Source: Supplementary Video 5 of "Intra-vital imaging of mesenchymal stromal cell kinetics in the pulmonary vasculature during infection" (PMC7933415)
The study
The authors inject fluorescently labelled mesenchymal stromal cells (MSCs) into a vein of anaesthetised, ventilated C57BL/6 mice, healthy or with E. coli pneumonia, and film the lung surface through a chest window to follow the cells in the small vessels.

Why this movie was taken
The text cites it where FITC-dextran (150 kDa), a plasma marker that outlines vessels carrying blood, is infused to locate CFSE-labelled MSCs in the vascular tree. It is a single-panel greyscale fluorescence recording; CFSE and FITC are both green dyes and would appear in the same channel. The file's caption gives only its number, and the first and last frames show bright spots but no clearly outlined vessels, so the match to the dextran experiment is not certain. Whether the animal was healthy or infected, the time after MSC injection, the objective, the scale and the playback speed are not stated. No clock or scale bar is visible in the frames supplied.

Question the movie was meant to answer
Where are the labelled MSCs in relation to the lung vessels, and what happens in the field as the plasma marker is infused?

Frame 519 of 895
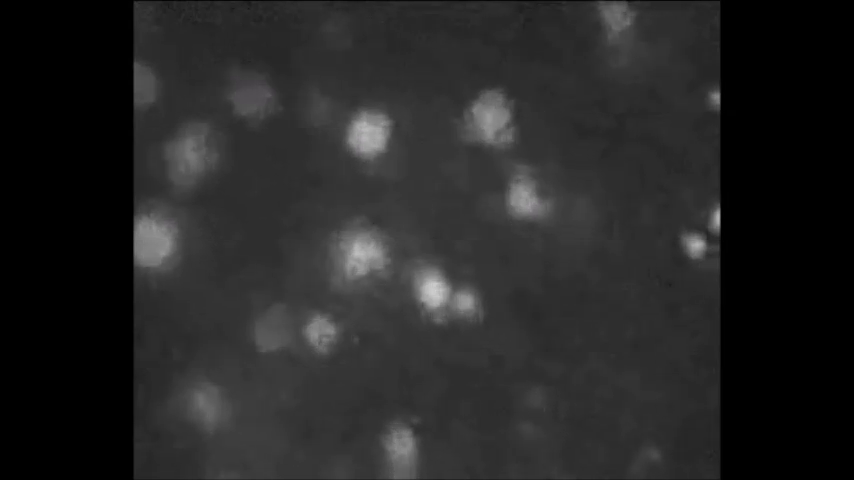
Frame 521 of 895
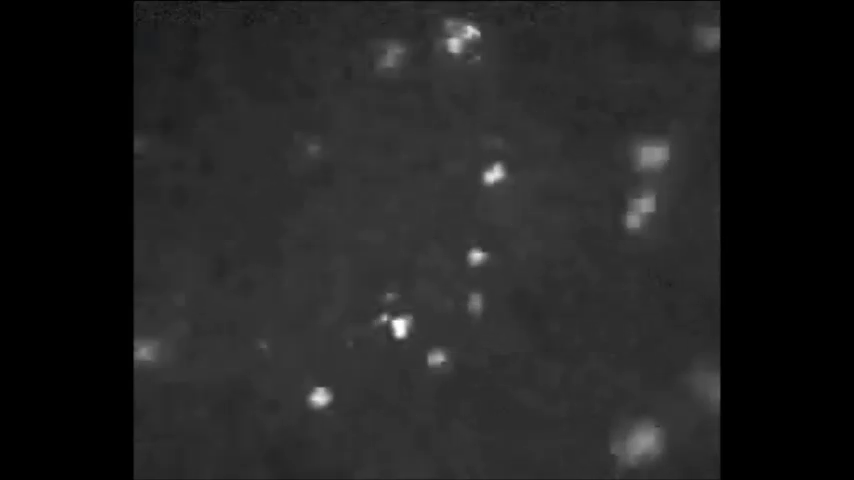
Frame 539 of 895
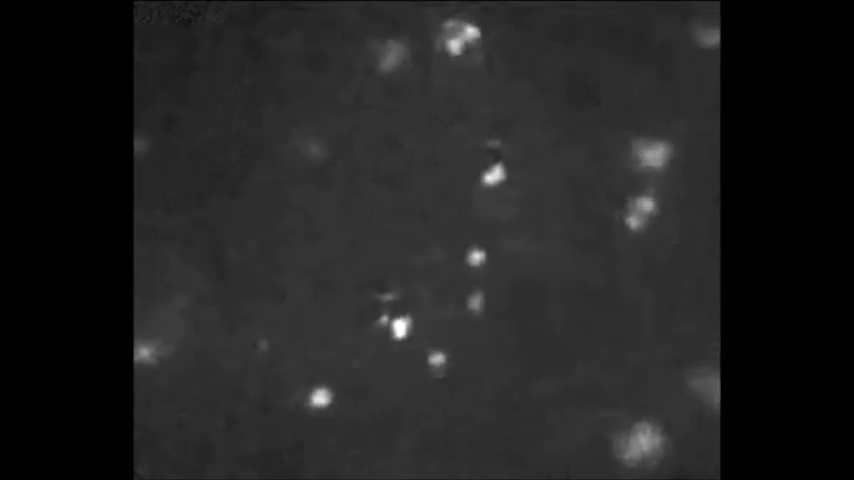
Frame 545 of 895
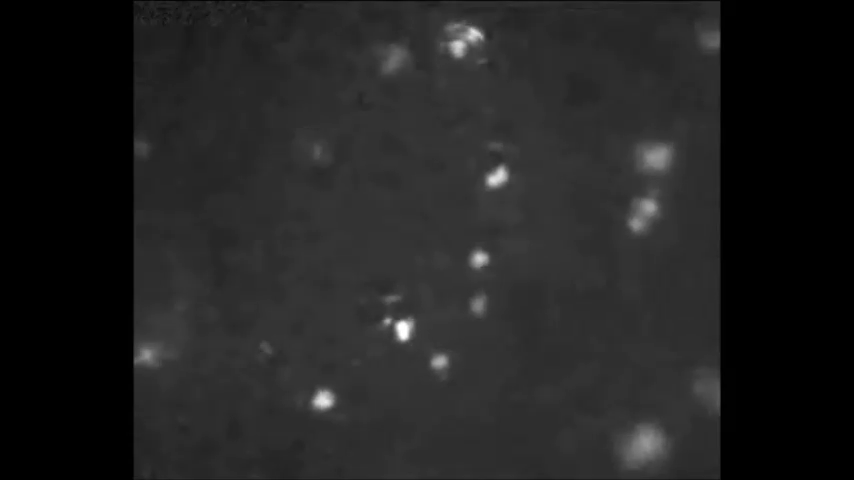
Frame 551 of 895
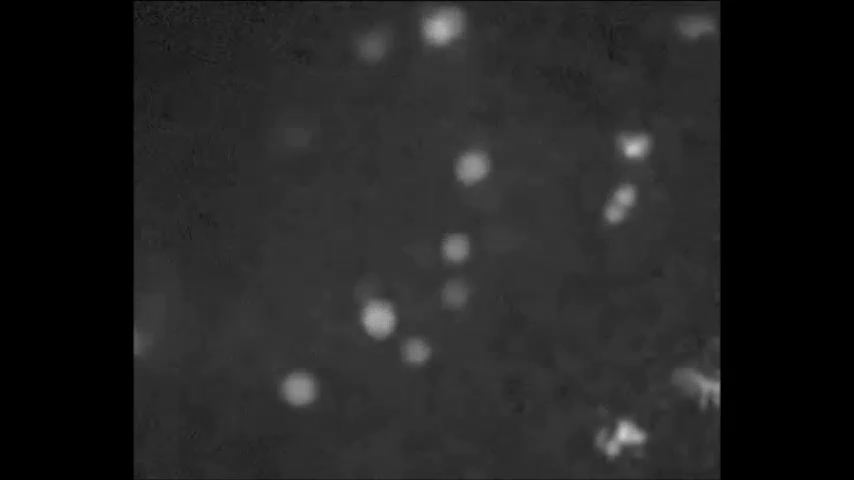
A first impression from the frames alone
Plasma marker fills neighbouring capillary territories in a fixed order. Seen: each rise in tissue brightness begins in certain patches, and other patches follow about four to ten frames later. In the first and third fields two waves each repeat the order; the second field has only one wave. Inference: FITC-dextran boluses reach neighbouring territories through supply paths of different length or resistance. The repeat makes random mixing or a gain change unlikely, and would give a map of arrival delay across the subpleural bed with lodged MSCs as landmarks. The background mentions dextran only as a locator, not this timing.

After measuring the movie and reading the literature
Dye fills lung-surface patches in a repeatable order
In both views of one mouse-lung movie where two dye pulses were filmed, some patches of the lung surface lit up a fraction of a second before others, and the second pulse repeated the order of the first.

What cannot be decided comes first: the movie does not show whether late patches are separate territories on longer supply paths or simply the downstream side of the early ones. No vessel walls, flow direction or red-cell speeds are resolved, there is no injection log, and there is no dextran movie without MSCs.

What is seen is firm but small in scope. The tissue brightens in five waves across three fields, each starting in patches. I aligned frames on the lodged cells, masked them and timed each tile's half-rise against its own peak. Most tiles fill within 5-7 frames, about 0.2 s if the 17.3-frame motion cycle is the stated 100 breaths per minute. In 2 of 2 fields with two waves, the second repeats the order of the first: rho 0.59 and 0.73. Field 2 has one wave and cannot be tested.

The main danger is that dim tissue looks late through camera lag or compression, since arrival falls with amplitude in every wave. With amplitude, position and radius held constant the repeat is 0.61 and 0.63, above all 272 null maps each time, and positive in every quadrant. Between fields, weak positive correlations (0.07-0.26, two just under p=0.05) fall to -0.03 to 0.18 and within their nulls. Early patches also clear early in 5 of 5 waves, and clearance maps repeat, as a passing pulse should.

Field 1 is the weaker case. Its held-out delay is 1.8 frames, below my two-frame sampling, against 4.3 in field 3, and its second wave crosses a blurred inspiration with a jump at 383. The reader's four to ten frames is thus only partly met.

Dextran pulses moving through a fixed vascular layout explain this best. Fig. 4A shows field 2 unevenly filled and labels it dextran. Distance from MSCs has no consistent effect: one wave of five gave p=0.014, not repeated by its partner.

The paper uses the dextran to place cells and reports no timing in the passages, figures (3, 4, 5) and supplement I read. None of five other movies has a comparable wave. Local transit of FITC-dextran through subpleural lung is long known (Wagner 1982, reviewed in PMC7145899). The repeat map is a modest new case of that. Logged red-dextran pulses before and after MSCs, with tracked red cells, would settle the cause.

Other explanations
1. Compression or tube-camera lag delaying dim areas in a repeatable way (about 7% as main cause). For: arrival falls with amplitude in all five waves; blocky frame 381. Against: repeat holds with amplitude and position held constant (0.61, 0.63); late tiles in fields 2 and 3 peak 6-10 frames later and cross above early tiles during washout. It probably coarsens times, most in field 1.
2. Stroke phase, focus, motion (about 4%). For: blur at field 1 wave 2. Against: field 1's waves start at different phases yet agree; unregistered frames agree.
3. Fixed illumination or camera pattern (about 2%). For: weak positive between-field correlations, two at p just under 0.05. Against: none survives the controls.
4. Lodged MSCs set the delay (about 5%). Cell distance v arrival rho 0.09, 0.34, -0.32, -0.10, -0.13, p 0.57, 0.014, 0.063, 0.51, 0.44: sign inconsistent, and the one p<0.05 is not reproduced by the other wave in that field.
5. Random mixing (<1%): contradicted by 2 of 2 repeats.

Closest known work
Nearest opened: PMC7145899 (review, passages read). It describes Wagner et al. 1982: FITC-dextran injected in dogs and watched through subpleural vessels to time local capillary transit (12.7 s v 0.75 s for whole lung). Same: dye pulse, subpleural bed, local timing. Differs: dog, no lodged MSCs, no repeat-order map in the passages read. It lists Baumgartner 2003, heterogeneous capillary recruitment among adjoining alveoli (title only; original not opened). What is left as new: a tile-level order of filling that repeats between two pulses in 2 of 2 fields of a mouse lung holding MSCs.
PMC7933415 (source, opened): same movie used for localisation.
PMC12128961 and PMC5363551 (listings only, not opened): time-to-peak in kidney and blood supply time in tumours. Eight searches found no closer match; older physiology papers are largely outside that index.

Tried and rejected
Amplitude, linear position, radius, threshold and registration as causes: correlation persisted. Fixed pattern shared between fields: weak before controls, within null after. MSC distance as cause: no consistent effect. Comparable waves in the five other movies: none.

